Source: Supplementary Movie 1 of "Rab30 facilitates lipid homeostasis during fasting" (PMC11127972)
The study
The authors study Rab30, a little-characterised member of the Rab family of membrane-trafficking GTPases, in mouse hepatocytes. They use knockout mice, protein-interaction methods and imaging to examine where Rab30 is found and what it does in the liver.

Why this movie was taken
It is part of the basic description of Rab30 in living cells. Primary hepatocytes were isolated from mice given a liver-specific AAV8 vector (TBG promoter) that overexpresses Rab30 tagged with the red fluorescent protein mScarletI (the supplement also lists an HA tag). The single grey channel is taken to be mScarletI-Rab30, so brighter means more tagged Rab30; no Golgi, nuclear or cell-border marker is shown. It was filmed live on a spinning-disk super-resolution confocal (CSU-W1 SoRa, 60x oil objective), and the view is zoomed in. One panel, 247 frames, scale bar 10 µm. No clock is printed, and the frame interval and playback speed are not stated.

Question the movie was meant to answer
How do Rab30-marked membranes behave over time in a living hepatocyte, in shape, position and relation to one another?

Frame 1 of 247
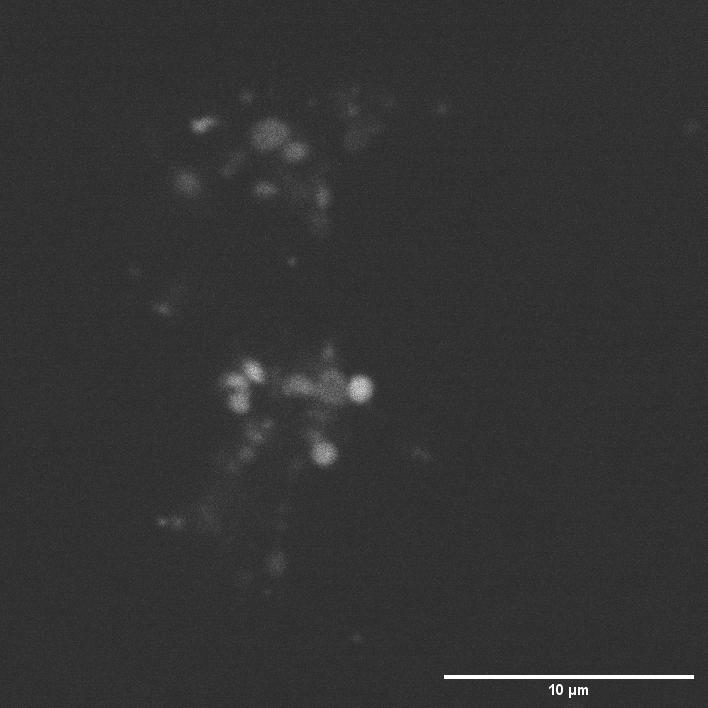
Rab30 is a molecular switch. Like other Rabs, it is expected to sit on membranes through its lipid tail when GTP-bound, recruit effectors that tether, move or reshape those membranes, and return to the cytosol when GDP-bound. In other cell types it has mostly been placed at the Golgi. A hepatocyte secretes heavily and keeps many Golgi elements, endosomes and lysosomes, with vesicles hauled between them along microtubules. The movie asks whether Rab30 membranes are fixed compartments or ones that move, touch, fuse and divide.

At the start, mScarletI-Rab30 is concentrated on discrete organelles, with little signal in the surrounding cytoplasm. They form two loose groups several micrometres apart: a dimmer one, and a brighter one with round bodies about 1 µm across, a tight trio, and fainter, irregular material linking some of them. Dots of a few hundred nanometres, probably transport vesicles, lie scattered around. Brightness differs between neighbours, so they may carry different Rab30 loads, though some may simply lie out of focus.

The large bodies look filled rather than ringed. They could be swollen Golgi or endosomal elements, or lysosomes that have accumulated the tag; overexpression may enlarge them. Contact is visible, but one frame cannot distinguish docking, continuity or overlap.

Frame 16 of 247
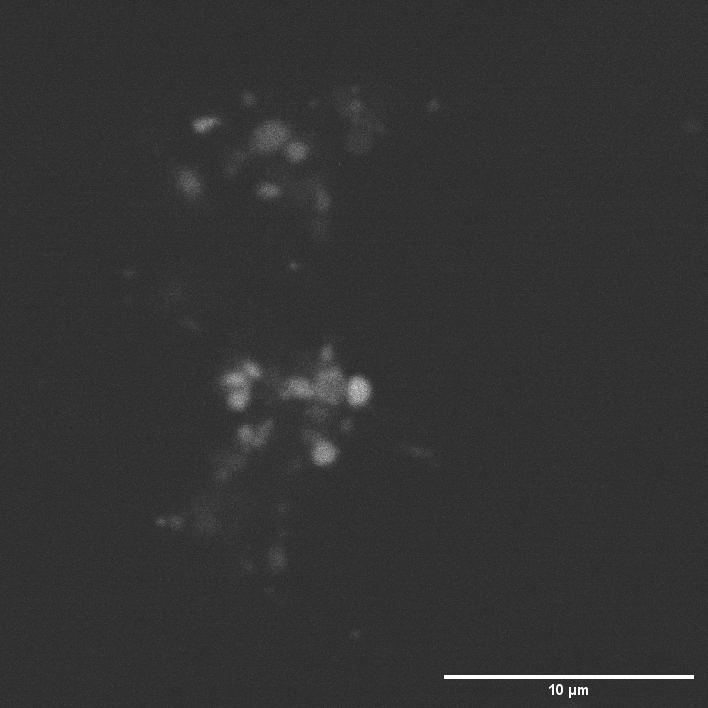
Rab30 membranes are already behaving in two ways: large bodies that stay put, and smaller elements that move or rearrange around them. The big round bodies keep their places and most of their brightness, as expected if they are anchored by the cytoskeleton or crowded by their neighbours. The brightest only becomes slightly oval, and one member of the tight trio dims and looks smaller, which could be membrane loss or a tilt out of focus.

Below the trio, the row of separate dots gathers into a brighter V-shaped element, while a fainter streak remains behind it. This fits tethering or fusion, but could also be dots overlapping in depth. A small spot appears between the two brightest bodies about midway through the interval and brightens steadily; its source is not visible, and it may be rising into focus. A dim dot between the two groups creeps about 1 µm toward the bright group, steadily and becoming elongated, probably carried along a microtubule, though drift is possible. A pair of dots farther out barely moves, so not all small carriers are in transit.

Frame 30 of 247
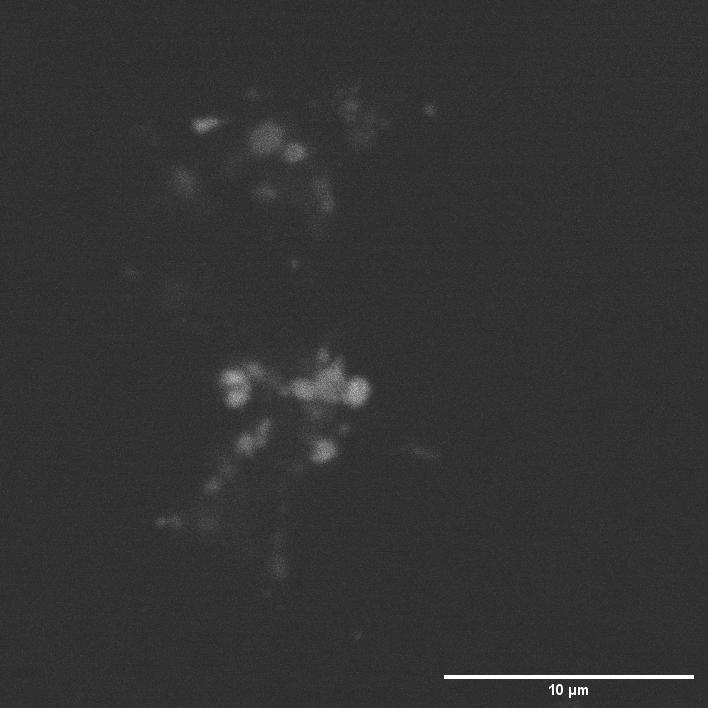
The smaller Rab30 membranes are now being drawn out into tubes and chains, while the large bodies still hold their places. The third member of the trio progressively loses its round shape and becomes a faint arc reaching toward the central cluster, whose near end tapers to meet it. This looks like a tubule pulled along a microtubule, perhaps linking the two sets of organelles, but membrane continuity is unproven. It also makes stretching a better explanation for that member's earlier dimming than loss of membrane alone.

The brightest body holds its position but not its load: its peak signal is now about a quarter below its starting level, while the large central body touching it has become brighter. Rab30 may already be passing between them, although a tilt bringing one over the other would look similar.

Below, the V-shaped element opens into a round body and a short rod, and the streak behind it resolves into dots along the same line. The earlier gathering was therefore more likely tethering or overlap than full fusion, and the alignment suggests a shared track. Late on, the large central body shows a second short projection, possibly a budding tubule or an arriving carrier. The dot that had crept between the groups fades, probably leaving focus.

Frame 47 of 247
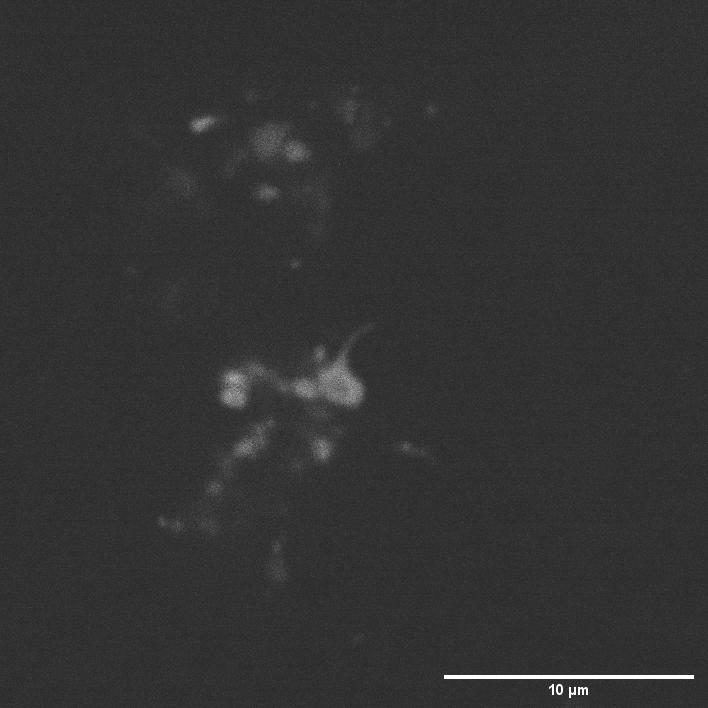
The large central body and its bright round neighbour now seem to be joining while a tubule is pulled from them, so the big Rab30 bodies are not fixed after all. The cleft between the two fades, the round body moves slightly inward, and its extra brightness evens out into one outline. This is what fusion with mixing of Rab30 across a shared membrane would look like, although overlap in depth could mimic it.

Meanwhile, the short projection on the central body lengthens steadily into a thin, curved tubule about 2 µm long, still attached by a tapered base. Its growth outward from the body supports budding over an arriving carrier. A motor probably pulls it along a microtubule; no scission is visible. The small spot beside it stays separate.

The arc toward the remaining pair persists, so that link is more than a brief encounter. Off to the side, a faint streak gains a brighter head with a trailing tail, probably another tubular carrier.

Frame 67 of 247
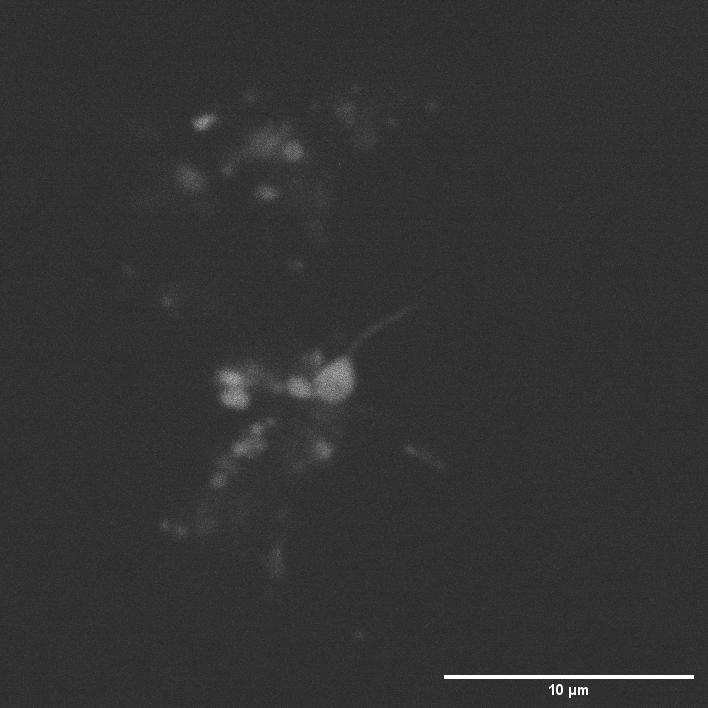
The fused-looking Rab30 body relaxes into one compact organelle while still feeding membrane into its tubule. Its outer lobe is absorbed, and the two-part outline becomes a single rounded teardrop with no cleft returning, while the total signal of the merging area falls by only about a tenth. Early in the interval the brighter signal is drawn around a dimmer core as a rim, then evens out. This is what a membrane-bound label would do if it spread from one organelle's surface over a larger neighbour, and it strengthens fusion over overlap in depth, although a lumenal marker would be needed to prove it.

The tubule lengthens from about 2 to nearly 4 µm, straightening and becoming faint toward its tip, with growth slowing late. It remains attached, and the body's point faces along it, as expected under a pulling force, probably from a motor on a microtubule. The membrane could come from the body's spare surface as it rounds up. A separate, faint and blurred spot lies beside the tubule's base, probably a carrier partly out of focus.

The bright body on the other side stays in contact but remains distinct, so touching alone does not lead to merging. The arc toward the pair dims, through thinning or focus, while the pair tilts apart slightly. The lateral carrier keeps its bright head and trailing tail with little net travel, and the aligned row below again resolves into beads.

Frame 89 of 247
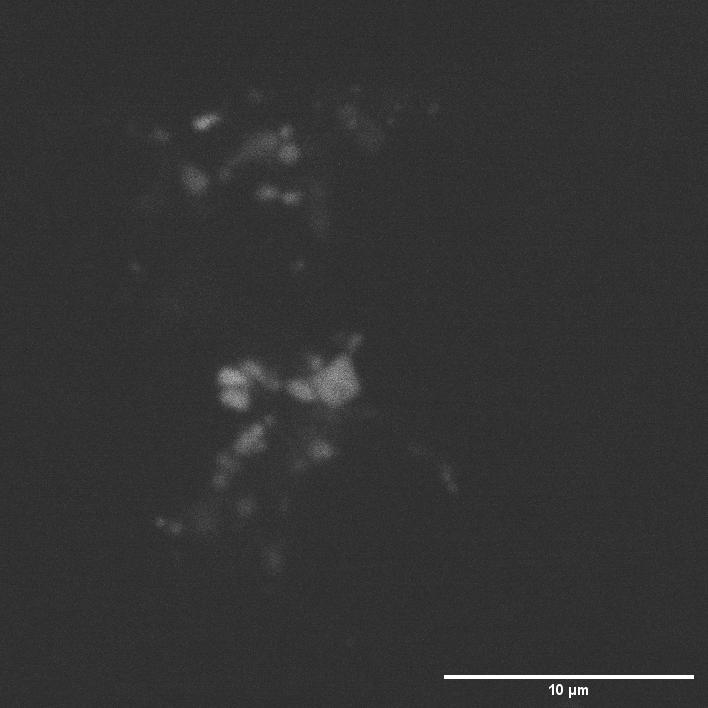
The Rab30 tubule fails to pinch off and is pulled back into its parent organelle. It stays extended at about 4 µm for the first half of the interval, then shortens without a break, two to three times faster than it grew, to a round knob on a short neck, about 1 µm from the body to its outer end. It bows and thickens as it shortens, suggesting lost tension, probably because the motors let go or their microtubule shrank, so membrane tension reeled the tube in. No fragment is left along its path, so this is retraction rather than scission. The parent body becomes broader and more angular, perhaps as membrane returns while neighbours tug on it.

The faint separate spot beside the tubule's base stays in place throughout, about 0.6 µm from the knob at the end, so it is not a piece of the tubule.

The arc beside the pair brightens into a thick hook, and the body facing it stretches toward it, so that contact is being remodelled rather than lost. The lateral rod fades, then reappears farther out at a steeper angle, as if following a curved track. In the dimmer group, a spot brightens and moves up to a neighbour without merging.

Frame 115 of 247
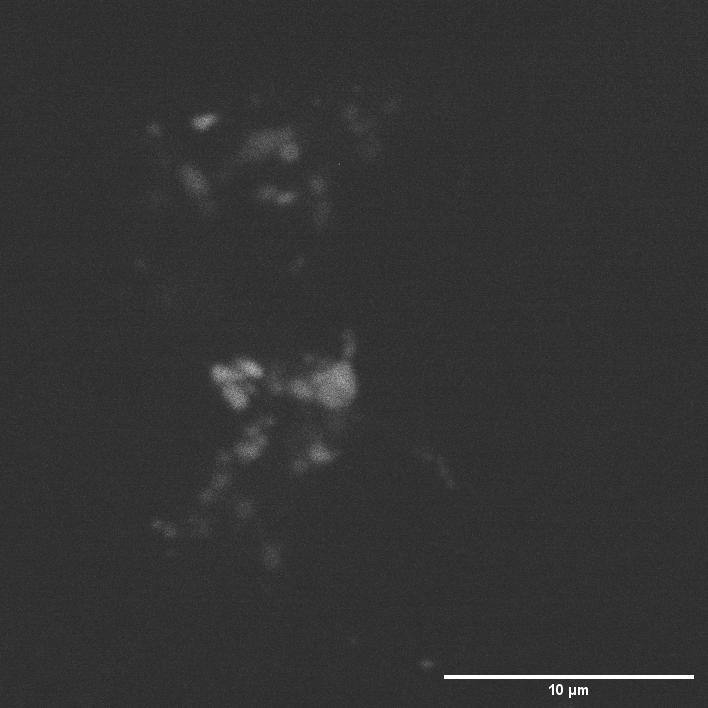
The stretched Rab30 organelle beside the pair pulls itself back together, so its drawn-out shape was reversible. Its thick hook condenses early into a compact, bright oval pressed against the pair, restoring the trio. The link toward the central cluster meanwhile thins into faint beads. Probably the pulling force eased, or the bridge broke, and membrane returned to the oval, though a tilt into focus would also brighten it. The pair elongates and splays as the oval settles in, yet all three stay distinguishable: again contact without clear fusion.

The large central body loses its corners and rounds up, as membrane does when tugging weakens. Its tubule has shrunk to a single bright knob on a short neck and stops retracting there. The separate faint spot beside it sharpens, brightens and, late in the interval, comes to lie against the knob's outer end, about half a micrometre from its centre. This looks like a carrier docking on the remnant, although a spot rising into focus and happening to line up would look the same. The two together look like one longer, swung stub, but the outer half is a newcomer. The small spot on the body's near side fades, through fusion or loss of focus.

Below, the thick element loosens into beads along its line, and the lateral carrier becomes a fainter, curved, beaded thread with little net travel.

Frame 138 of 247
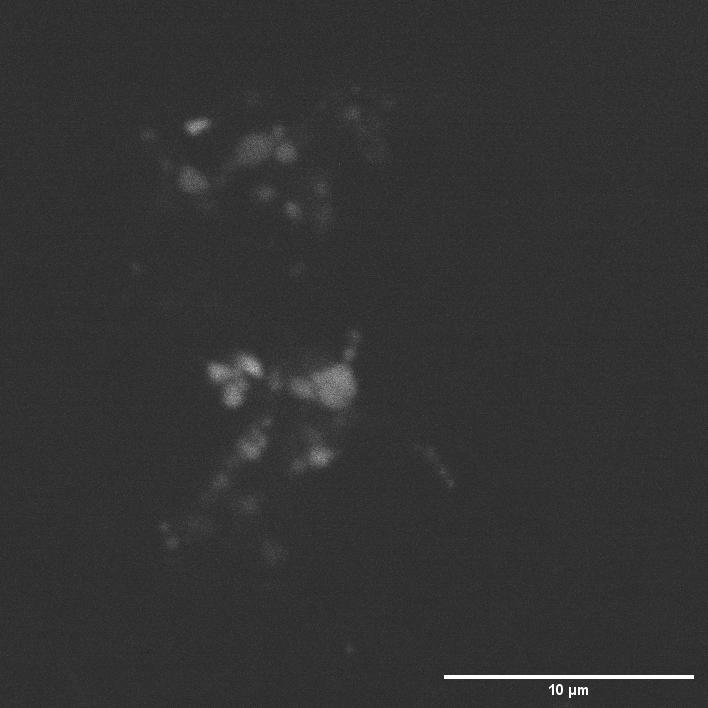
The two-part stub on the large Rab30 body is now clearly two separate objects: the knob left by the retracted tubule, on its narrow neck, and the carrier that came up beside it. Their centres move from about half to two-thirds of a micrometre apart, and the signal bridging them thins as each becomes rounder. The outer one brightens slightly. A tubule squeezed by constricting proteins could look similarly beaded, but the outer bead arrived from the side, so the beading is not evidence of fission. The pair most likely shows tethering without fusion, or two membranes held on the same track.

Elsewhere, drawn-out organelles relax. The lower member of the trio shortens and rounds, leaving three distinct lobes that still touch, which again argues for tethering rather than fusion. The bridge to the central cluster is now mainly one faint bead, so any continuous link there has probably thinned or broken.

In the dimmer group, two touching spots part as one moves about half a micrometre away, through undocking or division, while a nearby elongated body becomes rounder and brighter. The lateral thread stays in place and beaded, suggesting that it is tethered.

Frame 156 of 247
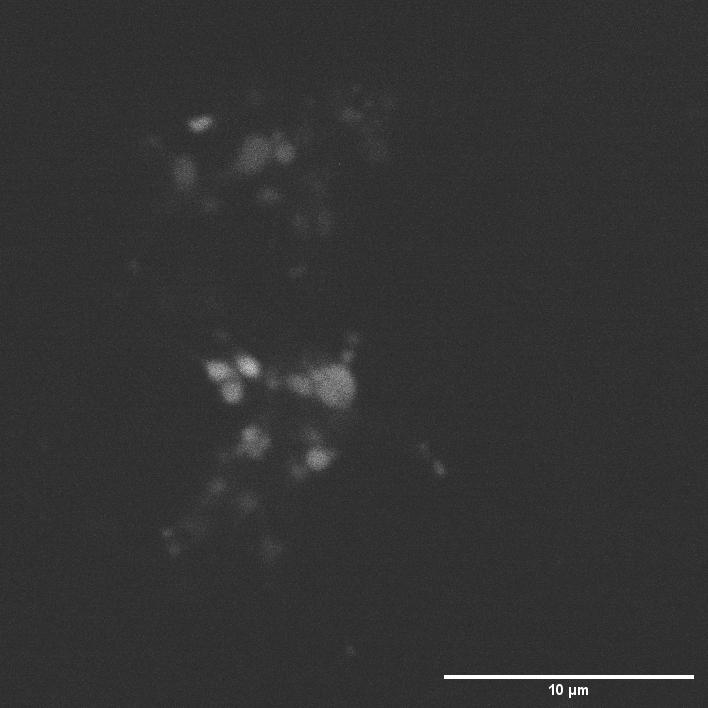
Rab30 membranes mostly pull inward and become compact here, while the tubule's remnant and the carrier beyond it hold their places. The lateral thread finally changes: its far end draws back almost 1 µm and its signal gathers into a bright oval, leaving a faint spot behind at the inner end. A stretched tubule losing tension would do this, as would beads sliding together along a microtubule. If the thread was tethered, its outer anchor has probably let go.

Below the trio, the body that had a small extension toward it absorbs or loses that point and rounds up, while its link to the row of dots thins. Its neighbour also becomes rounder and brighter, with dim satellites still touching it.

The remnant knob on the large body keeps its brightness and its neck, while the carrier beyond it dims slightly, so neither fusion between them nor release from the body is seen. The trio's lobes become more sharply separated without parting, again favouring tethering. In the dimmer group, one spot fades as it shifts, perhaps leaving focus, and a larger body elongates and moves about half a micrometre.

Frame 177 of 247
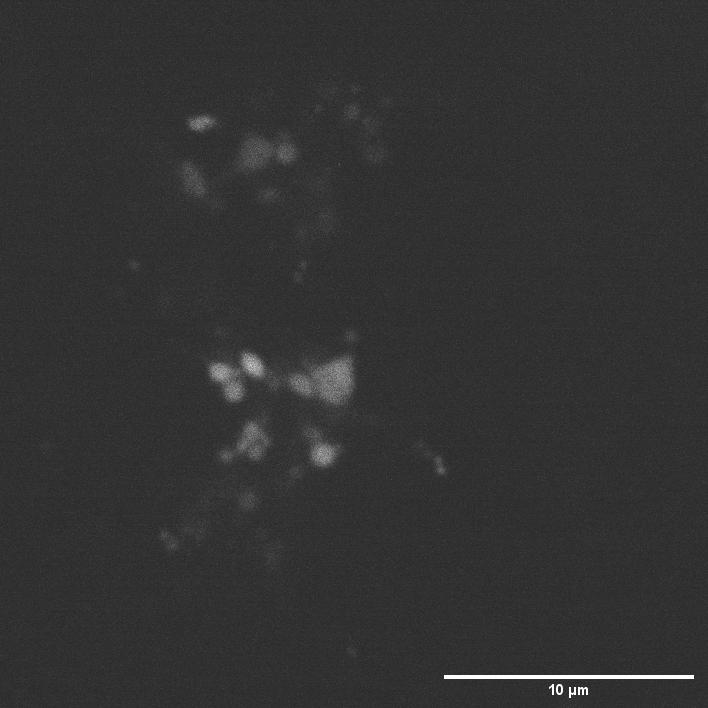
The large Rab30 body takes back the last of its tubule. The knob holds through the first third of the interval, then within about five frames it flows into the body, which changes from round to triangular with a corner where the knob had been. The tubule's whole cycle thus ends in reabsorption. The carrier that had been lying at the knob's outer end stays almost in place across a dim gap, as expected of a separate organelle. The sharp corner suggests that the body is still under tension there, perhaps through a tether to the same track or to the carrier itself.

Below the trio, the rounded organelle resolves into lobes around a dimmer centre, so it is probably a vesicle cluster or curled tubule. A dot brightens at its edge as one in the row disappears, perhaps a carrier arriving. The lateral oval and the small carrier between the groups each become two touching dots, through division or rotation of an existing pair. The outlying pair of dots does the reverse, closing from about 0.7 to 0.5 µm apart.

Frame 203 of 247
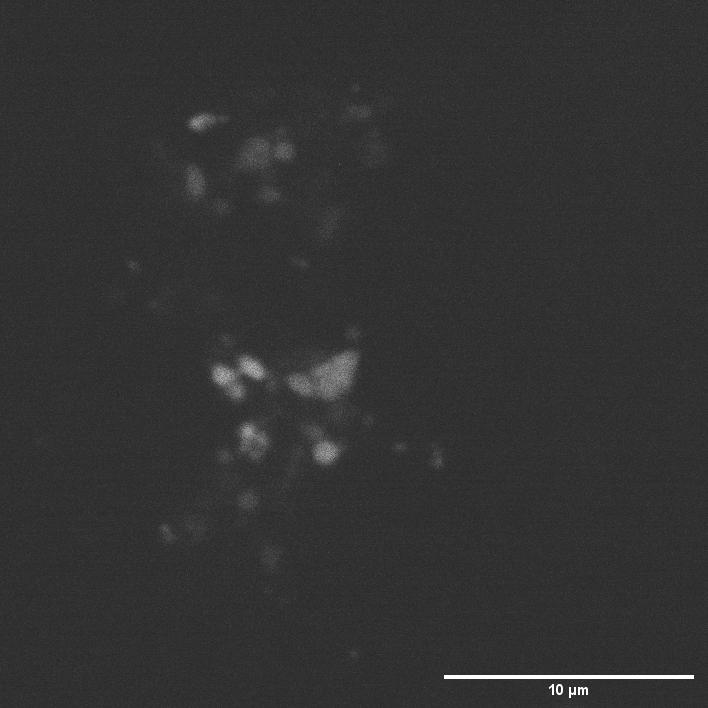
The large Rab30 body is being drawn into a wedge that points toward the small carrier just beyond its corner. Over the interval it gradually loses its lower corner while the corner facing the carrier sharpens, so membrane is redistributed along the pulling axis. The carrier hardly moves and the dim gap remains. This persistent tension suggests that a motor or tether still holds the body's tip, perhaps on the track that the tubule once followed or through a link to the carrier too thin to resolve. The adjoining body stays in contact but distinct.

The two dots between the groups return to one short, reoriented element, making rotation or a transient pairing likelier than the division I offered earlier. The lateral pair dims, and late on a separate spot appears about 1.5 µm inward of it, possibly a carrier on the same track or one entering focus. The outlying pair now touches but still shows two lobes.

Below the trio, the cluster becomes more clearly ring-like, with one bright lobe. The trio's lower member fades, through focus or membrane loss, and the brightest body of the dimmer group puts out a short tail, possibly a new tubule.

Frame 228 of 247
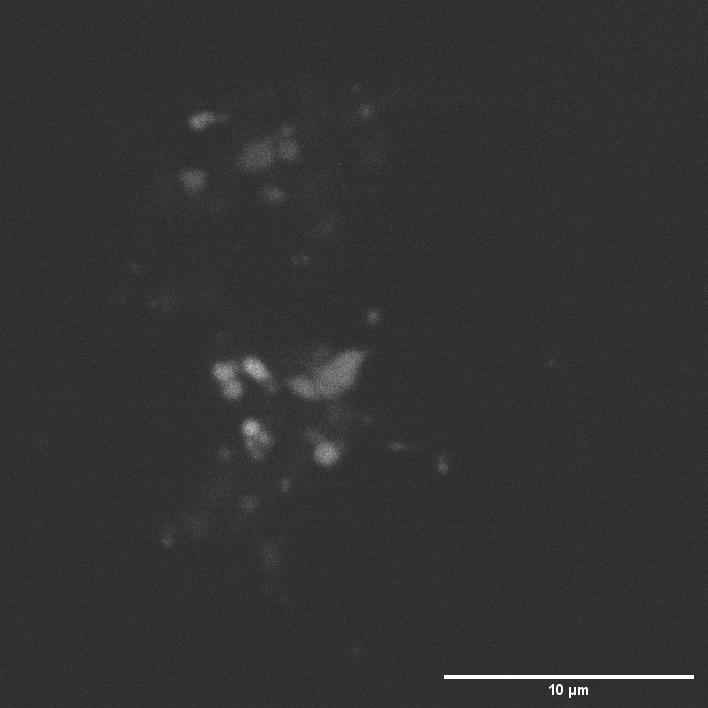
The small carrier beyond the large Rab30 body now travels away on its own. It creeps about 1 µm, becoming more compact and brighter, while the body's tip advances only about 0.2 µm and the gap nearly doubles. That slow, directed movement suggests motor transport along a microtubule. Because this carrier lay beside the tubule before the tubule retracted, its departure is better read as undocking than as scission. The body slims into a beak aimed nearly the same way without springing back, so something other than the carrier probably still pulls on it; its neighbour remains attached, with a cleft that is becoming shallower.

The outlying pair of dots, drawn together over the preceding intervals, collapses at the end into nearly one spot: a small fusion, or two dots turning in line with the view.

The trio's oval extends a short tail toward the central cluster, so that link can be rebuilt. The lower member recovers its brightness and rounds up, making focus likelier than the membrane loss I offered earlier.

Below, the ring-like cluster becomes a bright round lobe with dimmer ones trailing. A small spot emerges along the faint streak nearby, perhaps a condensing tubule. In the dimmer group, an elongated body rounds up, while the short tail persists without growing, so it remains only a candidate tubule.

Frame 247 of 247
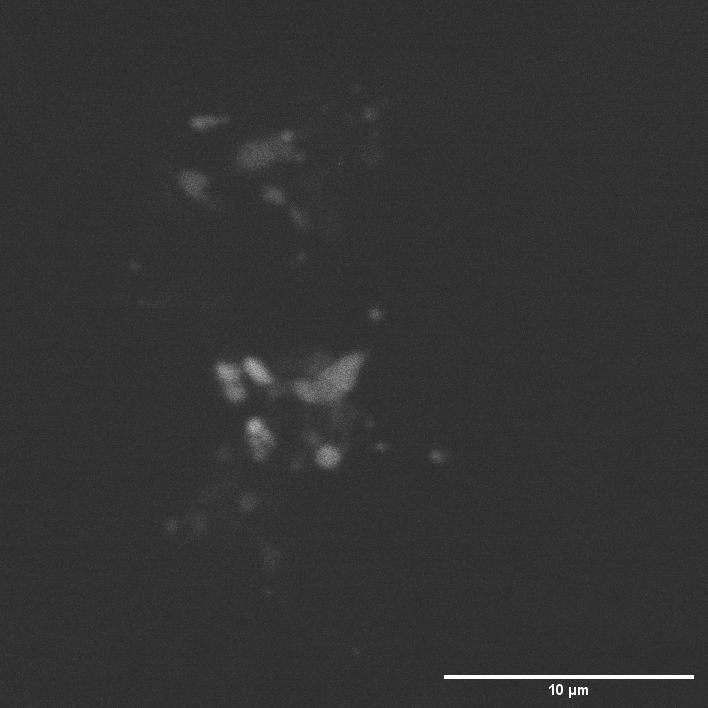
The large Rab30 body may now be merging with the neighbour it has touched for most of the movie. The cleft between them gradually fills and their brightness evens out, leaving a nearly continuous wing-shaped outline, though a notch and a dip of about a tenth remain at the join. If this is fusion, the contact I took as stable tethering may have been a slow prelude to it, but overlap in depth could look the same and the mixing is less complete than in the early merger. The other end stays drawn into a beak that narrows slightly. The carrier that left its tip has almost stopped, about 0.1 µm farther on, so its transport is intermittent.

The outlying pair is now one compact spot, with a brighter peak and a smaller area than either of the last two-lobed views, and it does not separate again. Fusion is likely, although two dots stacked in depth are possible.

The small carriers mostly move inward. A faint one creeps just over 1 µm toward a spot in the dimmer group, brightening and elongating as it aligns with it, probably along a microtubule. The inner lateral dot also advances over half a micrometre toward the cluster. The candidate tubule in the dimmer group lengthens while its parent body thins and dims, supporting membrane being drawn into it. The trio's faint link persists, while its lobes stay distinct.

